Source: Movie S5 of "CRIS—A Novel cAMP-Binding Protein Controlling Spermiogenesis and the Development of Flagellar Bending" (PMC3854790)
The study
The authors made Cris knockout mice (exons 5–7 replaced by a neomycin cassette) and compared their sperm with wild-type sperm, including how the flagellum beats.

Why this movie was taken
It shows a Cris-deficient mouse sperm from the cauda epididymis, loaded with Diazo-2 ("2-Diazo"), a cell-permeant scavenger that rapidly binds free calcium once activated by UV light; Movie S4 is the wild-type counterpart. Cells were gently tethered to the glass; those analysed were attached by the head only, with a freely beating flagellum. It is a single greyscale view with a title card first. No fluorescent calcium reporter is mentioned for this movie; the methods describe dark-field imaging for sperm motility, while the caption says only epifluorescence microscope, 10× objective plus 1.6× lenses. Recorded at 95 frames per second; the UV flash lasted 100–200 ms. Playback speed, time of the flash in the file and scale are not given, and some frames are repeats.

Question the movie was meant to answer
Does the flagellar beat of a Cris-deficient sperm differ before and after the UV flash, and if so, how?

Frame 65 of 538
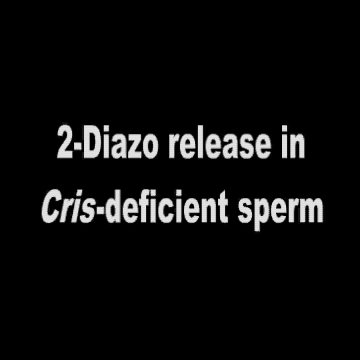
The system is a single mouse sperm from the cauda epididymis that lacks CRIS, a protein with a cyclic nucleotide-binding domain. A sperm is a head carrying the nucleus, a midpiece packed with mitochondria, and a long flagellum built around a 9+2 axoneme. Dynein arms, fuelled by ATP, slide neighbouring microtubule doublets, and switching of dynein activity between opposite sides of the axoneme turns sliding into travelling bends. From other work, cAMP acting through PKA supports beating, while calcium, entering largely through CatSper channels in the principal piece, biases the bends and makes the beat deeper and more asymmetric. Losing CRIS might upset either control or their balance.

The experiment tests calcium's part. Diazo-2 binds calcium weakly until UV converts it to a high-affinity buffer, so the "release" named on the card should remove free calcium rather than supply it. If excess calcium holds the mutant flagellum in an abnormal bend, the flash should relax it toward a more symmetric beat; if the defect is structural or lies downstream of calcium, the shape should persist.

The frame is only the title card, identifying the Cris-deficient cell. No sperm is visible yet, so its beat before the flash remains unknown.

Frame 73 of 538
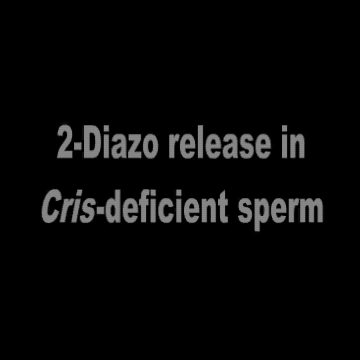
The Cris-deficient sperm has still not come into view: only the title card is present, and its fading is an editing transition, not the UV flash or any response of the cell. Nothing can yet be said about the beat or about calcium in this flagellum.

When the cell appears, the first thing to establish is its resting state before the flash: whether the flagellum sends bends from midpiece to tip, whether those bends are equally deep on both sides, and whether the midpiece stays bent one way. That baseline matters because activated Diazo-2 can only reveal a calcium effect as a departure from it. Binding of calcium by the activated chelator is fast, so a flagellum held by free calcium would probably change within a few beats, whereas a slower change could reflect downstream signalling or fading energy supply.

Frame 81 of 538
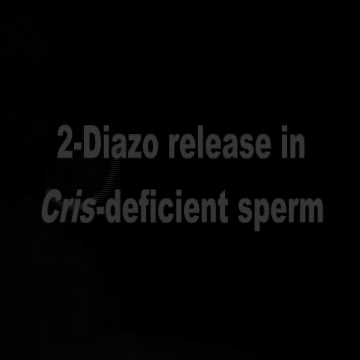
The Cris-deficient sperm is just coming into view through the fading title, and its flagellum already appears to be moving. A faint curved streak, probably part of the flagellum, lies in clearly different places in two successive views and seems to bow in opposite directions. In the second it is smeared into fine comb-like lines, as expected if it moved during video capture. This suggests that dynein is still driving microtubule sliding and that the mutant axoneme can bend, so losing CRIS has probably not paralysed this cell.

It does not yet show a normal beat. The head and the full flagellum cannot be traced, so bend depth, symmetry and travel from midpiece to tip remain unknown, and two positions cannot give a beat frequency. The gradual brightening is the fade-in, so nothing here marks the UV flash or activation of Diazo-2.

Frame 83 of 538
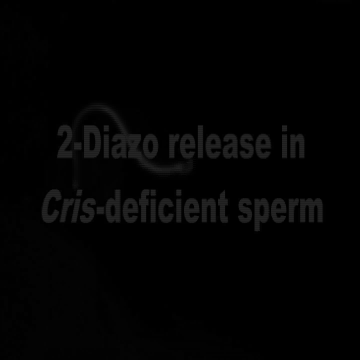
The Cris-deficient flagellum is actively bending along much of its length: over this interval it goes from a broad single arch to an S-shape, with a deep bend followed by a shallower one of opposite sense. Two opposed bends at once imply that dynein on opposite sides of the axoneme dominates at different levels, so losing CRIS has not abolished this switching. This strengthens the earlier inference that the axoneme is motile.

One bend is deeper than the other at this instant, but that could be an ordinary phase of the beat rather than a calcium-driven bias. Wave direction is also unsettled, because the head is not secure: the thicker, hook-like end may be the head, yet that end appears to shift, with comb-like motion artefacts, where a tethered head should stay put. Nothing marks the UV flash, so these shapes cannot yet be assigned to a time before or after it.

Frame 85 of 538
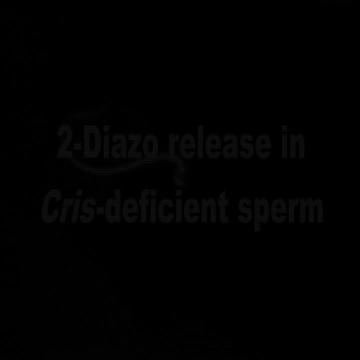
The Cris-deficient sperm is sending bends from its head toward its tail tip, which settles the wave direction left open before. The bend that lay near the thicker, hooked end moves steadily along the flagellum toward the thin end, while an opposite bend forms behind it. That fits dynein activity switching sides near the base, with the change then spreading distally. The hooked end is therefore very probably the head. Its earlier apparent shift now looks mostly like pivoting about a nearby attachment as the flagellum pulls on it.

The proximal flagellum reverses its curvature, so the midpiece region is not locked in one direction here. Farther out, the flagellum folds back until its faint tip points toward the head side, so bending remains deep distally. Less than a full beat is visible, so calcium-related asymmetry cannot be judged. The cell dims together with the title, so this is an editing fade, not the UV flash; the pre-flash baseline is still unestablished.

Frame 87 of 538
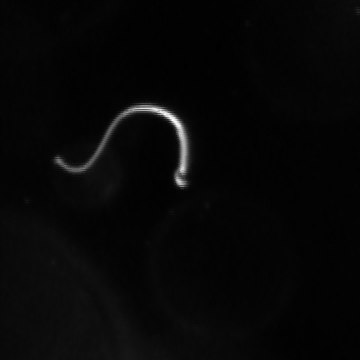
The Cris-deficient sperm now carries one large bend from the head through the midpiece and a smaller, opposite bend near the tip, as expected if dynein on opposite sides of the axoneme dominates at different levels. The hooked head sits almost where it did before, so this cell is tethered by the head with its flagellum free, and the earlier idea of pivoting about an attachment holds up.

The flagellum thins from base to tip, fitting a midpiece with a mitochondrial sheath and outer dense fibres that taper distally. That stiff base nevertheless sits in an arch turning through well over a right angle, so it can still bend strongly. Compared with the last clear shape, the arch is larger and farther from the head, consistent with distal spreading, but the title cut interrupts the sequence and continuity is uncertain.

The sudden visibility is that cut, with no sign of the UV flash. One deep bend cannot show calcium-driven asymmetry; the opposite half-beat is needed for comparison.

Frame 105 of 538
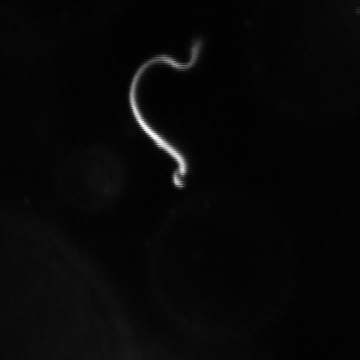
The Cris-deficient sperm keeps up a vigorous beat and now shows the opposite half-beat that was missing. Dynein activity switches sides at the base about every two to three frames, and each bend then travels to the tip, so one beat lasts about five frames and between three and four beats fit this interval. The midpiece is therefore not locked.

The two half-beats are unequal near the base. Over roughly the proximal third, the bend away from the head's hook turns the flagellum through about 130 degrees at its peak, while the bend toward the hook reaches only about 75. Farther out both senses become deep, each approaching half a circle, so the bias is mainly proximal. Calcium is one candidate cause, since CatSper-dependent calcium entry sustains waveform asymmetry in hyperactivated mouse sperm (PMC2729922); an intrinsic asymmetry of the axoneme or its dense fibres is another.

The whole flagellum also swings steadily round the tethered head, by about 45 degrees here, which suggests that the unequal strokes give a net torque. No flash is evident, so this is the resting pattern against which Diazo-2 should be judged.

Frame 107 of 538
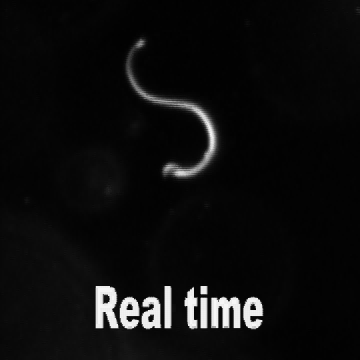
The Cris-deficient flagellum is building a new bend at its base and passing the older ones toward the tip. The small neck bend deepens and spreads through the midpiece until it turns the flagellum by roughly half a circle. The opposite bend ahead of it moves from mid-flagellum into the thin distal part, and the reversal at the tip runs off the end. This steady succession fits dynein switching sides near the base, with curvature then triggering the switch farther along, and it strengthens the earlier inference of head-to-tip propagation.

The head swings sharply about its tether as the bend starts, probably under torque from the flagellum. It then stays almost still while the bend keeps growing, so the later deepening is true axonemal bending.

Only part of a cycle is seen, so this deep arch alone does not show calcium-driven asymmetry. The "Real time" caption is an edit, with no visible flash, so there is still no evidence that Diazo-2 has been activated.

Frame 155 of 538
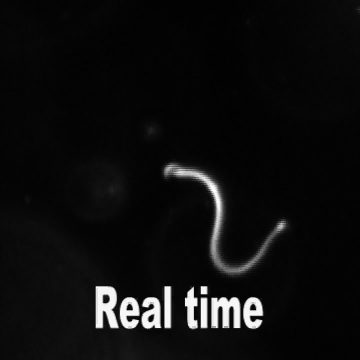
The Cris-deficient sperm keeps beating vigorously while its whole flagellum swings round the tethered head. Over about ten beats the average direction of the flagellum turns by roughly 150 degrees, always one way, with the to-and-fro of each beat riding on top. The head stays in place but rotates, as expected of a cell pivoting on its attachment.

The proximal flagellum bends both ways in every beat, so dynein still switches sides near the base. The bend away from the hook is consistently the deeper one, reaching about 130 degrees near the base and at times forming a U-shape, against about 75 degrees toward the hook. This makes the proximal asymmetry a stable property of the beat and not a chance of phase. Such a bias gives the flagellum a mean curvature and so could produce the net torque, although drag from the glass could also contribute. Calcium could set the bias, but so could intrinsic axonemal asymmetry.

Each bend can be followed from base to tip, and the beat stays close to five frames long. No flash is evident, so calcium's role remains untested.

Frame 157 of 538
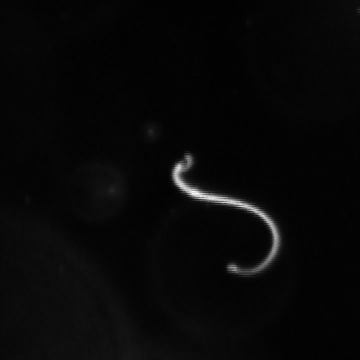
The Cris-deficient sperm completes another proximal reversal: dynein near the base switches sides, so a bend of the opposite sense appears at the neck and deepens to more than a right angle. The bend that occupied the proximal flagellum meanwhile moves into the distal half and grows to about half a circle. The older opposite bend shrinks to a small hook at the tip and then runs off the end. This ordered sequence again supports head-to-tip propagation. The travelling bend probably deepens because sliding continues along the thinner, more compliant distal flagellum.

The head swings round while the neck shifts less, so this cell may pivot close to the head–neck junction; part of the neck's deepening could be this rotation.

The caption vanishes at an edit, so skipped beats cannot be excluded. Both bend senses remain available, and no flash is evident, so this is still no test of calcium's role.

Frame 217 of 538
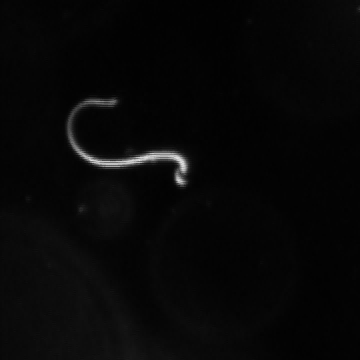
The Cris-deficient sperm turns around its tether by about 150 degrees over twelve beats, always in one direction and at a nearly constant rate of about 13 degrees per beat. The head turns with the flagellum while the head-neck region stays roughly in place, so the earlier idea of a pivot near that junction gains support.

The flagellum is not held in one S-shape: every beat carries a full reversal at the base, and bends of both senses travel to the tip. The bend away from the hook still dominates near the base, at about 120 to 130 degrees against about 75 to 85 toward the hook, so the proximal bias has persisted unchanged through the turning. The side of the hook and the favoured bend sense both stay the same, which suggests that the cell turns flat against the glass without rolling over.

A steady bias and a steady turn fit together, because unequal opposing strokes give a net torque on a tethered cell; drag from the glass could add to it. No flash is evident, so whether calcium sets the bias remains untested.

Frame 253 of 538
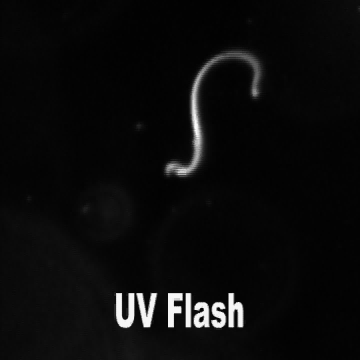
The Cris-deficient sperm carries each dynein reversal from base to tip through about seven beats, so the similar shapes seen at intervals are one recurring phase of an ongoing beat. The deep proximal bend grows, moves into mid-flagellum and then shrinks to a hook at the tip. Behind it the base reverses and an opposite bend arches out into the distal flagellum, before the first sense re-forms at the neck. The head swings to and fro with these reversals. The cell turns only about 13 degrees in each beat, adding up to roughly a right angle over the interval.

Both senses become deep farther out, but near the base the bend away from the hook reaches about 130 degrees and its opposite about 70, so the proximal bias is strong and steady. Calcium or intrinsic axonemal asymmetry could cause it.

The "UV Flash" caption has just appeared, but the field has not brightened, so it probably announces a flash still to come and Diazo-2 is not yet shown to be activated. The beat has not changed with the caption, and these cycles serve as the baseline.

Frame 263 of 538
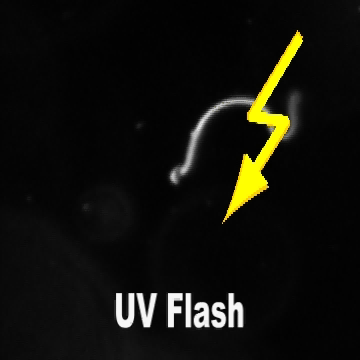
The Cris-deficient sperm repeats its beat almost unchanged through roughly two cycles. Each time, a proximal bend away from the hook, reaching well over a right angle, moves into mid-flagellum and shrinks to a hook near the tip, while dynein switching near the base starts an opposite bend behind it. That opposite bend is the weaker one near the base and becomes a deep arch only farther out. The recurrence confirms the proximal bias, but calcium and intrinsic axonemal asymmetry both remain possible causes.

The distal flagellum blurs and its tip brightens at matching phases, so the beat probably has some out-of-plane motion. The cell goes on turning about its tether, by about 20 to 25 degrees here, much as before, and the head stays near its attachment.

The arrow has only just joined the caption, and the field has not yet brightened, so these cycles still belong to the baseline. The arrow hides part of the distal flagellum, but the proximal part, where the bias lies, remains visible, so Diazo-2's effect can be judged there in the next beats.

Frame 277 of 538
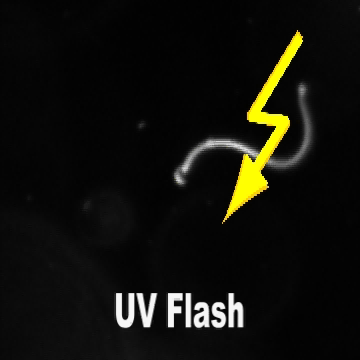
The UV flash falls in this interval, lighting the whole field for a single frame about three frames in, and the Cris-deficient flagellum changes within the next beat. Just before the flash the base still made its deep U-shaped bend away from the hook, turning through about 100 degrees or more. In the two beats after it the same bend reaches only about 25 and then about 50 degrees, so at that phase the midpiece is nearly straight. The bend toward the hook, about 80 degrees before the flash, is still about 80 degrees after it, so it is now the deeper one near the base.

The selective loss of one bend, with no pause in the beat, is what would be expected if activated Diazo-2 removed calcium that had been promoting that bend. Dynein still switches sides and bends still reach the tip, so bend initiation does not need that calcium. An effect of the UV light itself cannot be excluded from this cell alone.

Turning about the tether also fades over the first one to two beats, consistent with the unequal strokes having driven it. The arrow hides part of the distal flagellum, so this reading rests on the proximal part.

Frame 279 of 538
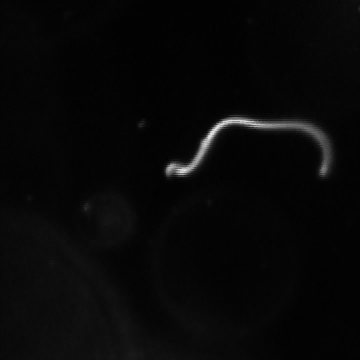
The Cris-deficient sperm keeps its altered beat as the flash caption and arrow disappear. The bend toward the hook fills the mid-flagellum as a broad arch of nearly half a circle, while the older bend away from the hook narrows toward the tip. Dynein then switches at the base as the head rotates on its tether, but the new bend away from the hook is only a short, shallow one at the neck, where before the flash it would have been growing into a deep U-shape.

Beyond it, the bend toward the hook is split into a moderate part in the proximal half and a deeper part near the tip, joined by a nearly straight stretch. Probably the travelling arch flattens in the middle because the shallow opposite bend separates successive arches only weakly.

This fits Diazo-2 having removed calcium that deepened the bend away from the hook. The reversal itself survives, so calcium seems to set how far this bend grows and not whether it starts. Two views are little evidence alone, but they agree with the beats just after the flash.

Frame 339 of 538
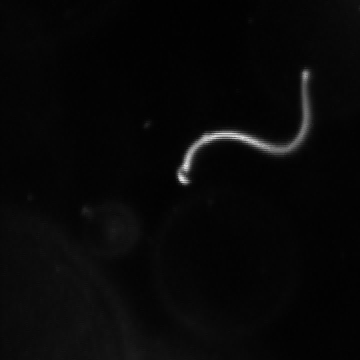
The Cris-deficient sperm now beats with its proximal bias reversed. Over about a dozen beats the bend away from the hook reaches only about 20 to 40 degrees near the base, down from about 130 before the flash, while the bend toward the hook holds at about 80 degrees. The midpiece therefore goes from arched one way to nearly straight, and the mean curvature near the base has changed sign. If Diazo-2 was activated, calcium was promoting mainly the one bend, and its removal leaves dynein switching but with the other side dominant.

The steady turning about the tether, about 13 degrees per beat before the flash, has stopped and even creeps slightly backward. This supports unequal strokes as its cause, although firmer sticking could contribute.

The beat continues at close to its old rate or slightly faster, from about 5.1 frames per cycle before the flash to between 4.6 and 4.9. The toward-hook arch repeatedly splits into two humps joined by a nearly straight stretch, probably because the shallow opposite bend barely separates one arch from the next. The tip still defocuses at one phase, so out-of-plane motion persists.

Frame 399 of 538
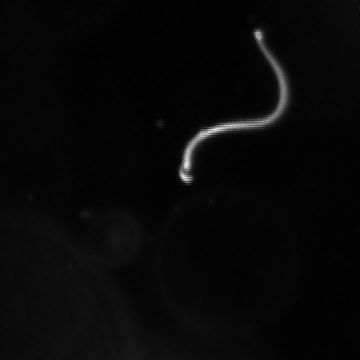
The Cris-deficient sperm keeps its altered beat well after the flash, through about thirteen more cycles. Near the base the bend away from the hook still reaches only about 30 degrees, while the bend toward the hook stays at about 85, so the reversed proximal bias persists. The toward-hook bend grows and spreads into mid-flagellum as a broad arch; behind it the base straightens or bends only gently the other way before the next arch forms. The split form of that arch still recurs, as expected if the intervening bend stays weak.

Farther out both senses are still deep, so the weakened bend can grow as it travels. The effect is therefore strongest near the base. That could mean that calcium acts on bend formation there, or simply that the more compliant distal flagellum recovers curvature.

The average direction still does not return to its earlier turning and creeps slightly the other way. The beat lasts about 4.6 frames, a little faster than before the flash. A change that lasts this many beats fits a chelator that holds calcium low; bend initiation and propagation do not depend on the calcium it removed.

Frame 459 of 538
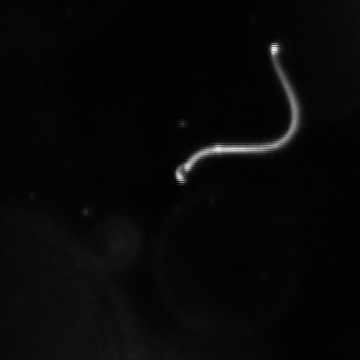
The Cris-deficient sperm begins to regain its lost bend. Near the base the bend away from the hook now averages close to 60 degrees, about twice its depth in the previous interval but still less than half of the roughly 130 degrees before the flash. The bend toward the hook stays at about 80 degrees, so the reversed proximal bias is shrinking toward balance. A partial return would fit calcium slowly recovering through entry or release once the activated buffer begins to fill, though no calcium signal is available to show this.

The turning about the tether also returns weakly in its original direction, by about 15 to 20 degrees over thirteen beats, roughly a tenth of its former rate. Its reappearance alongside the recovering bend supports a link between the two and argues against permanent sticking.

The beat stays at about 4.6 frames per cycle. Bends still travel from base to tip, and the split form of the toward-hook arch becomes rarer, as expected if the opposite bend again separates successive arches more clearly.

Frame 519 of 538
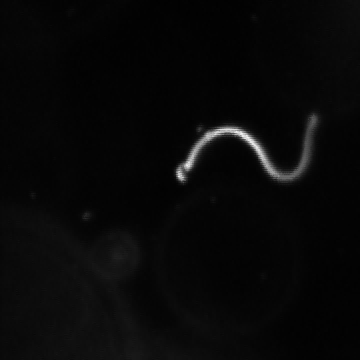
The Cris-deficient sperm is still passing dynein reversals from base to tip with no sign of running down, and its beat has settled into a partly recovered form. Near the base the bend away from the hook reaches about 60 to 65 degrees, half its pre-flash depth, and the bend toward the hook about 85. The neck now makes a clear reversal in each cycle as the head rotates, where soon after the flash it barely bent that way. The toward-hook arch then occupies the distal half while the base prepares the next one.

Turning about the tether continues slowly in its original direction, by about 20 degrees over thirteen beats, consistent with a proximal asymmetry that is now small. The beat stays at about 4.6 frames per cycle, slightly faster than before the flash.

Recovery has slowed and remains incomplete, so the loss of the deep bend was a sustained response and not a passing disturbance. It fits a lasting reduction in free calcium, with some calcium regained. An effect of the UV light on dynein or on the tether cannot be excluded here, but selective weakening of one bend without loss of beating makes general damage less likely.

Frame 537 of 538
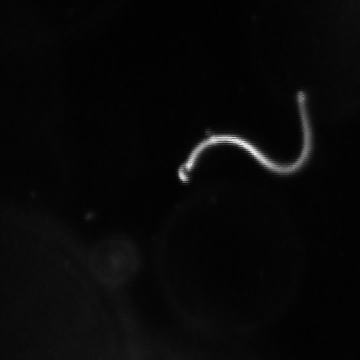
The Cris-deficient sperm ends the movie with a regular, repeating beat of about 4.5 frames per cycle, so four beats fit this interval and dynein switching still cycles reliably. In order, a toward-hook arch forms near the head and moves outward, the neck reverses as the head rotates, an opposite bend spreads along a nearly straight or gently curved base, and the arch re-forms. Each bend travels from head to tip.

The bend away from the hook has recovered a little further, to about 70 degrees near the base, still only about half its pre-flash depth, and the bend toward the hook remains at about 85. The two half-beats are thus almost balanced, where before the flash the first was nearly twice the second. The average direction no longer changes, as expected of a nearly symmetric proximal beat.

The final state therefore differs clearly from the baseline: the strong bias away from the hook has gone and the beat is slightly faster. The simplest reading is that this mutant flagellum's bias depended on calcium that Diazo-2 captured. One cell without a calcium signal cannot prove that, and what CRIS loss contributes needs the wild-type comparison.

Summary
A mouse sperm swims by cycling dynein activity between opposite sides of the axoneme, which turns microtubule sliding into bends that travel to the tip. Calcium can bias those bends. UV-activated Diazo-2 should remove free calcium, so a bias held by calcium should relax.

Times are frame numbers, because the frame rate of the file is unknown. Before the flash (frames 87–261) this head-tethered Cris-deficient cell beats with a period of about 5 frames. Near the base, the bend away from the head's hook reaches about 130 degrees and the bend toward it about 75. The cell turns steadily about its tether, by well over a full circle in all. The whole field lights up in frame 266 only, which marks the flash. Within the next beat the bend away from the hook collapses to about 25 degrees, then averages about 20–40 until frame 399, while the other stays at 80–85. Turning stops within one to two beats. From about frame 400 the lost bend partly returns, to about 60 and finally 70 degrees.

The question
Yes: the beat differs clearly before and after the flash. A strong proximal bias away from the hook is lost and at first reversed, so mean proximal bending goes from about +35 to −35 degrees, then drifts back to about −10. The change is selective, because the opposite bend keeps its depth, both bends still travel to the tip, and the beat never pauses. The period shortens modestly, from about 5.1 to 4.6 frames. This fits calcium promoting one bend in the mutant. In hyperactivated wild-type mouse sperm, blocking CatSper also rapidly abolishes asymmetry (PMC2729922). The wild-type cell of Movie S4 responds alike: its favoured proximal bend falls from about 70 to 20 degrees, its turning stops and reverses slowly, and its period shortens from about 4.2 to 3.3 frames. Calcium sensitivity of the beat therefore does not seem to need CRIS. This rests on one cell of each genotype, with no calcium signal and no flash without Diazo-2, so an effect of UV alone is not excluded.

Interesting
First, before the flash both proximal bends are nearly twice as deep in the mutant (about 130 and 75 degrees) as in the wild-type cell (about 70 and 40). Losing CRIS might raise calcium or loosen the limit on bending. After the flash the mutant stays biased toward the hook while the wild-type beat becomes nearly symmetric, so part of the difference may not depend on calcium. Confidence is low with one cell each. Matched-phase bend angles in many cells, with calcium imaging and electron microscopy, would test it.

Second, turning stops when the bias is lost and returns weakly as the bend recovers (400–519). Unequal strokes therefore probably drive it. Confidence is moderate, because the two cells turn in opposite directions despite the same favoured sense relative to the hook. Force modelling from three-dimensional waveforms could resolve this.

Third, after the flash the toward-hook arch often splits into two humps (279, 327, 332, 396), a form almost absent before. Successive arches may merge when the bend between them is weak. Confidence is moderate. Graded calcium buffering should make the split form commoner as that bend shrinks.

